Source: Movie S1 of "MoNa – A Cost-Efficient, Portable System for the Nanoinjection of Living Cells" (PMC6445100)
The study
The authors build a portable device that lowers a glass nanopipette (tip about 100 nm wide) towards a single living adherent cell, using the ion current through the tip as position feedback, so that molecules can be delivered into the cell by an applied voltage.

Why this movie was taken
To document the approach step by light microscopy. The cell is a living human osteosarcoma cell (U2OS); according to the general methods, medium is replaced by PBS before measurements. This is a single-panel white-light (transmitted) view in grey, with no fluorescent marker. The focal plane is fixed in the lower region of the cell, near the surface it grows on. At the start the pipette has been placed by hand about 20 µm above this plane, so it is out of focus and seen only as a dark shadow; it is then lowered automatically. The supplement mentions a yellow arrow on the pipette, but none is visible in the first and last frames. The printed clock runs from 0.0 to 59.7 s over 200 frames (about 0.3 s apart). No scale bar is given.

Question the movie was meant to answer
How do the appearance and position of the pipette tip, and the cell around it, change, if at all, during the approach?

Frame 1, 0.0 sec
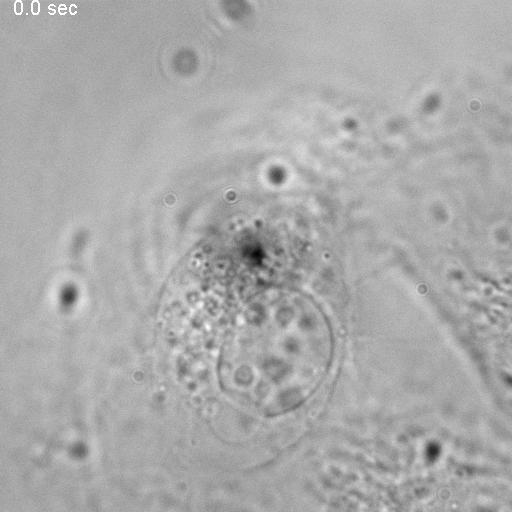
The system is a living U2OS osteosarcoma cell attached to its substrate, with a glass nanopipette poised above it. Its plasma membrane, backed by the actin cortex, separates the salty bath from the cytoplasm and is the barrier that injection must eventually cross. In such devices, ions flow freely through the tip until a nearby membrane narrows their path; the resulting drop in current tells the controller to stop. The approach therefore tests whether a tip can reach this soft surface without visibly disturbing the cell.

For now the cell looks intact. A smooth, continuous envelope bounds its large nucleus, and the rounded bodies inside are probably nucleoli. Vesicles and granules, likely lysosomes, endosomes and lipid droplets, crowd one side of the nucleus, while the peripheral cytoplasm is clear and nearly organelle-free. The rounded outline and clear rim could reflect limited spreading or mild swelling, which one frame cannot settle. Neighbouring cells lie alongside.

The diffuse dark patch over the granular cytoplasm, just beyond the nucleus, is most likely the pipette's shadow. Its blur fits a tip still well above the focal plane, so overlap with the organelles does not mean contact, and the membrane shows no evident dent.

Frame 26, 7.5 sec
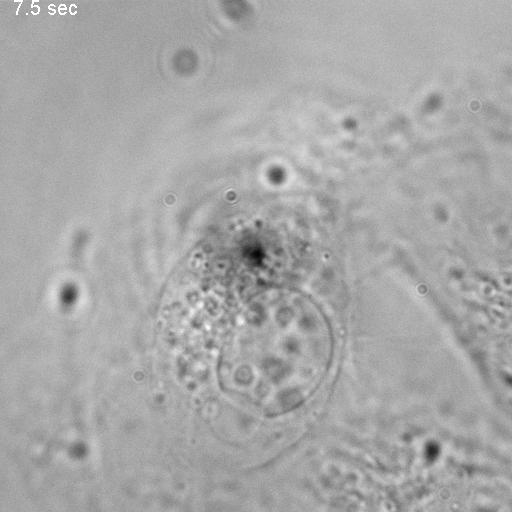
The cell holds its shape through these first seconds of the approach, with no visible mechanical response: its outer envelope, the nuclear outline and the bodies inside the nucleus all stay in place. If the tip were already pushing on the cortex, the crowded organelles beneath it would probably be displaced together. Instead, granules near the nucleus show only slight local changes in position or sharpness, without a shared direction, as expected where a dense cytoskeletal mesh hems them in.

The clear cytoplasm on the far side of the nucleus from the pipette behaves differently. There a small granule comes into focus within the first few seconds and wanders over a few of its own diameters. Such freedom suggests a sparser mesh in this organelle-poor region; thermal motion and motor activity cannot be separated, and a particle lying outside the cell is not excluded.

The pipette's shadow keeps its position over the granular cytoplasm, and its core looks at most marginally denser, too little to show how far the tip has travelled. The clear rim neither widens nor narrows, so there is no sign of rapid swelling or shrinkage over this interval.

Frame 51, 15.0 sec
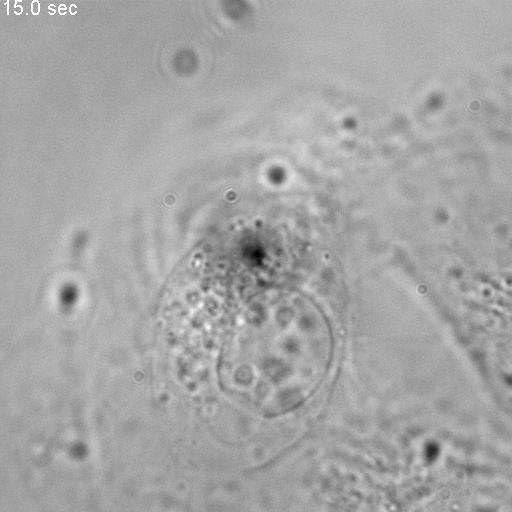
The cell stays mechanically quiet while the approach continues: its outer envelope, nuclear outline and intranuclear bodies hold position, and the clear rim keeps its width. This still gives no sign of the cortex being indented or of rapid volume change through a leaky membrane, though a small dent in the upper surface could escape a focal plane set low in the cell.

The clearest movement belongs to the granule in the clear cytoplasm. It travels away from the nucleus toward the cell edge by about a fifth of the nucleus's width in this interval, while the granules in the crowded region near the nucleus barely move. The contrast supports an organelle-poor region with little cytoskeletal hindrance. Diffusion or a motor-driven run could each produce this drift. A few vesicles at the edge of the granular region shift slightly or lose sharpness, probably by passing through the thin focal plane.

The pipette's shadow keeps its place over the granular cytoplasm, with only a marginal change in its dark shoulder. Faint diffraction rings around it shift slightly, which suggests that the tip is already descending; contact is not shown.

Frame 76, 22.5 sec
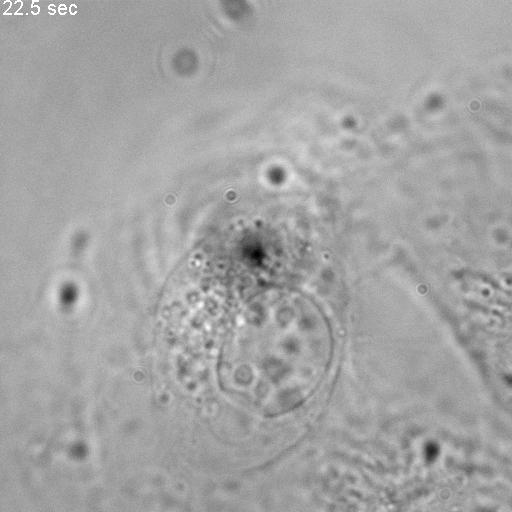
The targeted cell still shows no response to the approach: its envelope, clear rim, nuclear outline and intranuclear bodies keep their places, and the organelles beneath the pipette's shadow do not shift together. The shadow's dark core hardly changes, but the faint rings around it keep shifting, which fits a slow descent without revealing the tip's height or any contact. The granule in the clear cytoplasm turns back partway toward the nucleus and then fades from focus. This reversal makes diffusion, or motor-driven motion that switches direction, more likely than one steady outward run.

Movement is also clear away from the tip, over the neighbouring cell's thin margin. There a blurred body drifts a short way and returns, and changes from compact to elongated. A second, fainter lobe shows at about 18–19 s, so it may be two adjoining bodies turning around each other. They may be organelles in the neighbour's cytoplasm or particles lying on it. The reversal suggests jostling within a confined space rather than steady transport or flow. The neighbour's edge stays put, so the pipette need not be the cause.

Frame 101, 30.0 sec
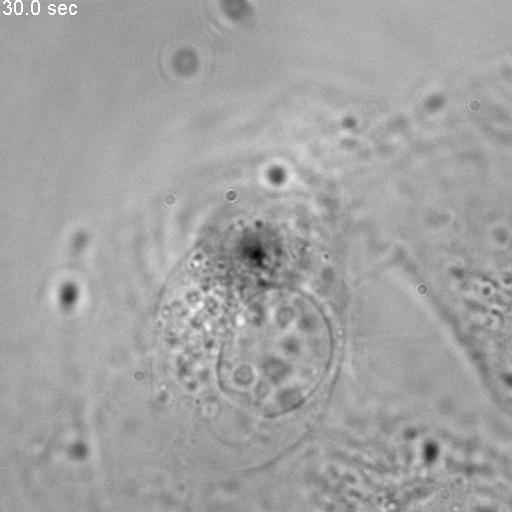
The cell remains mechanically quiet halfway through the movie, while the pipette's descent above it becomes clearer: its envelope, nuclear outline and intranuclear bodies hold their places, and the granules surrounding the tip's shadow keep their arrangement. A tip pressing hard enough to deform the deeper cytoplasm would probably shift these organelles together, so there is still no sign of such loading. A light touch on the upper membrane could remain hidden.

The pipette's shadow stays centred over the granular cytoplasm, but its dark shoulder softens and the core stands out more as a single spot. At the same time diffraction rings around the shadow change across a wide area of the cell, centred slightly to one side of the dark core. A granule moving beneath the shadow would not produce such rings, so the glass is probably coming down. The offset hints that the core is at least partly something in the cell.

Elsewhere, single vesicles change sharpness independently, including one at the edge of the granular region that becomes faint. This fits continued small organelle movements through the focal plane, without evidence that the pipette drives them.

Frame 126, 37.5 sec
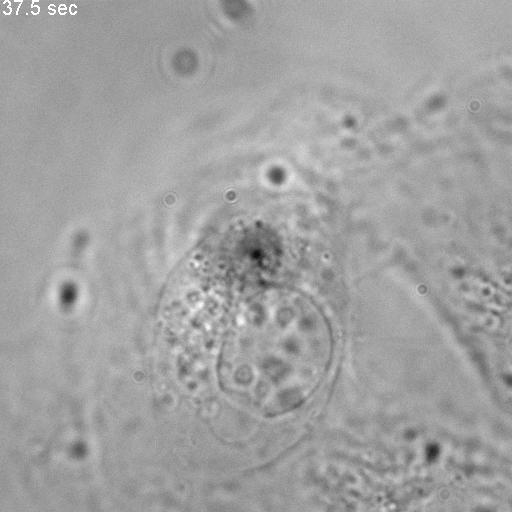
The cell still tolerates the approach without visible deformation as the tip comes closer. Over these seconds the dark shoulder beside the shadow's core fades steadily and the core tightens into a compact spot within a paler, rounder halo, as expected while the glass descends toward the focal plane. An organelle may still contribute to the dark spot, because the rings around the shadow remain centred beside it.

The vesicles around the halo and the short chain of granules leading toward the nucleus keep their arrangement, and the nuclear outline beside them stays smooth. The tip is therefore probably still above the cell or touching it too lightly to displace the deeper cytoplasm; contact cannot be read from sharpness alone.

Far from the tip, a granule near the cell margin on the granular side turns from dark to a pale ring, as expected for a small organelle drifting through focus. Over the neighbour's margin the elongated body separates into two, a broad one and a small one, confirming that two bodies had been lying side by side. The unchanged clear rim gives no hint of membrane leakage.

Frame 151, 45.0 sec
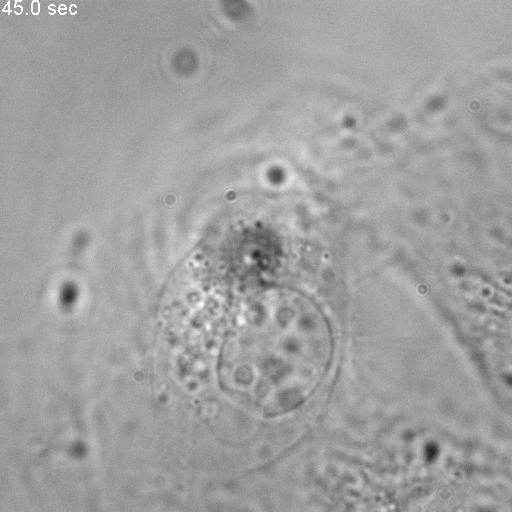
The cell still shows no deformation, while the optical signature of the approaching tip changes clearly. From about 41 s a bright spot emerges beside the dark core and strengthens steadily to 45 s, as the core shrinks without moving and the surrounding shadow becomes paler close to it. The tapered glass probably refracts light into this spot as the tip nears focus, although a refractile vesicle moving into focus could look similar. Because the dark core stays fixed while its surroundings change, it may well be an organelle beneath the pipette, so its earlier tightening is weak evidence for a sharpening tip.

The neighbouring granules and the nuclear outline keep their arrangement, so no visible push reaches the deeper cytoplasm; light membrane contact remains possible but unproven. The granule near the cell margin that had become a pale ring is dark again, which supports small organelles moving through focus independently of the tip.

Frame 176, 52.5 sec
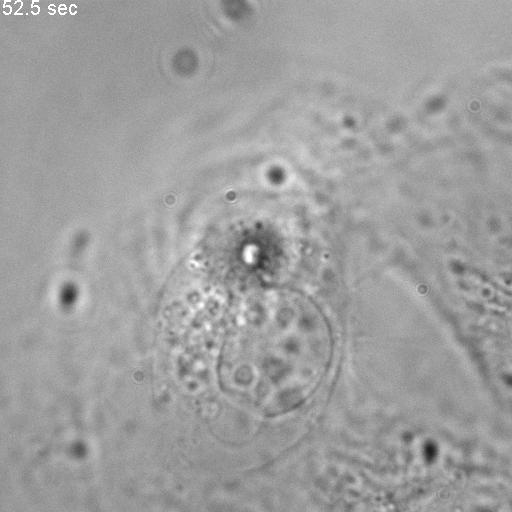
The cell still holds its shape as the tip's optical signature strengthens sharply, so the approach seems well advanced without visible damage. The bright spot grows steadily through the interval into a crescent larger than the nearby vesicles, and the surrounding shadow gathers more tightly around it. Light refracted by the tapered glass near focus explains both changes better than a refractile vesicle, so that alternative from the last note weakens. The crescent opens toward the dark core and partly covers it, as expected if the core is an organelle beside the pipette's axis, though part of the pipette's own pattern is not excluded.

From about 49 s the granules closest to the tip begin to shift toward the nucleus, typically by less than a hundredth of the nucleus's width. Those on the tip's far side and those between tip and nucleus move the same way, which purely radial distortion by the glass would not produce. Gentle loading of the cortex could, but so could tilted light through the taper. The nuclear outline just beyond stays smooth and the clear rim keeps its width, so neither deep indentation nor rapid swelling is evident. The tip may be near or touching the upper membrane; contact and penetration remain unproven.

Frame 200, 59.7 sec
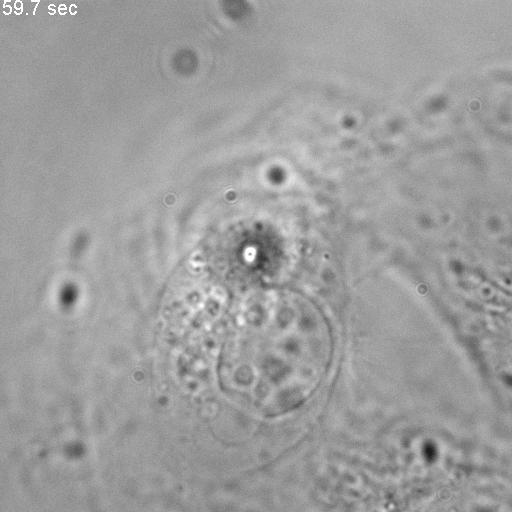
The cell ends the approach still intact, and the tip now seems to have stopped. Between 52.5 and about 56 s the bright crescent closes into a ring around a small dark centre, and the surrounding diffraction pattern stops changing by about 57 s. This plateau fits the controller halting the pipette as the membrane narrows the ion path, but the current is not shown. The ring is about an eighth of the nucleus's width, so it is light refracted by the glass, not a direct image of the 100 nm opening. It is centred beside the old dark core, which was therefore probably an organelle.

Granules near the tip continue their small common shift toward the nucleus and level off as the tip stops, typically after about a hundredth of the nucleus's width. This timing ties the shift to the pipette and keeps gentle cortical loading possible, although light redirected by the glass could imitate it. The authors report stopping as the tip reaches the focal plane, low in the cell, so the upper membrane may have been indented or crossed there unless the cell is thin. The nuclear outline and clear rim remain steady, while a granule at the far cell edge sharpens independently. The cell shows no gross deformation or swelling.

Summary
A living U2OS cell separates bath from cytoplasm with its plasma membrane, backed by a contractile actin cortex. In ion-current devices, a nearby membrane narrows the ion path through the tip, so the controller can stop before forcing its way in. Over 60 s the cell kept its envelope, clear rim, smooth nuclear outline and intranuclear bodies in place. Most granules in the crowded region stayed almost fixed or flickered through focus, while one in the clear cytoplasm roamed freely.

Up to about 30 s the pipette was a diffuse shadow over the granular cytoplasm, but shifting diffraction rings suggest descent from early on and show it clearly from about 22 s. By 37.5 s the shadow had tightened, from about 41 s a bright spot appeared, by 52.5 s it was a crescent, and by about 56 s a ring that then barely changed. This plateau probably marks the halt. From about 49 s until that halt, granules near the tip shifted slightly toward the nucleus. The ring is centred beside the old dark core, which was probably an organelle.

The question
The movie answers partly. The tip's appearance changes clearly, from a blurred shadow (0.0–30.0 s) to a bright spot (45.0 s) and a ring with a dark centre (59.7 s), which fits descent toward the focal plane. The rings and the final bright ring share nearly the same centre, so lateral movement is small. The cell shows no gross deformation or swelling, only a small common shift of granules near the tip. The movie cannot give tip height, contact, penetration or the cause of the halt, because it shows neither current nor the upper membrane. The authors report stopping as the tip reaches the focal plane, set low in the cell, so an indented or crossed membrane is possible.

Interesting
1. Granules close to the tip shift toward the nucleus by about a hundredth of its width, on both sides of the tip, from about 49 s until the tip stops; distant ones move much less. In other cells a nanopipette can compress the soft surface before touching it (PMC5166566). Gentle loading is therefore plausible, but light tilted by the glass could imitate it; confidence is low to moderate. Tracking fluorescent lysosomes with the lamp off during approach, retraction and sham descents beside the cell would separate these.

2. The cell has a rounded outline and an organelle-poor rim from the start, so the approach did not cause them. The group's earlier U2OS protocol also replaced medium with PBS for a cleaner current signal (PMC5264641). Limited spreading, swelling or weakened adhesion in PBS could each contribute; confidence is moderate to low. Imaging before and after medium exchange, with volume and adhesion markers, would test it.

3. A granule in the clear cytoplasm roams about a fifth of the nucleus's width within 7.5 s, then partly returns, while crowded granules barely move. This suggests dilute, weakly meshed cytoplasm there, though its depth is unknown. Over the neighbour's margin, a body that seems to turn proves to be two, which separate at about 31 s. Tracking with a membrane dye, then ATP depletion, could distinguish passive from motor-driven motion.

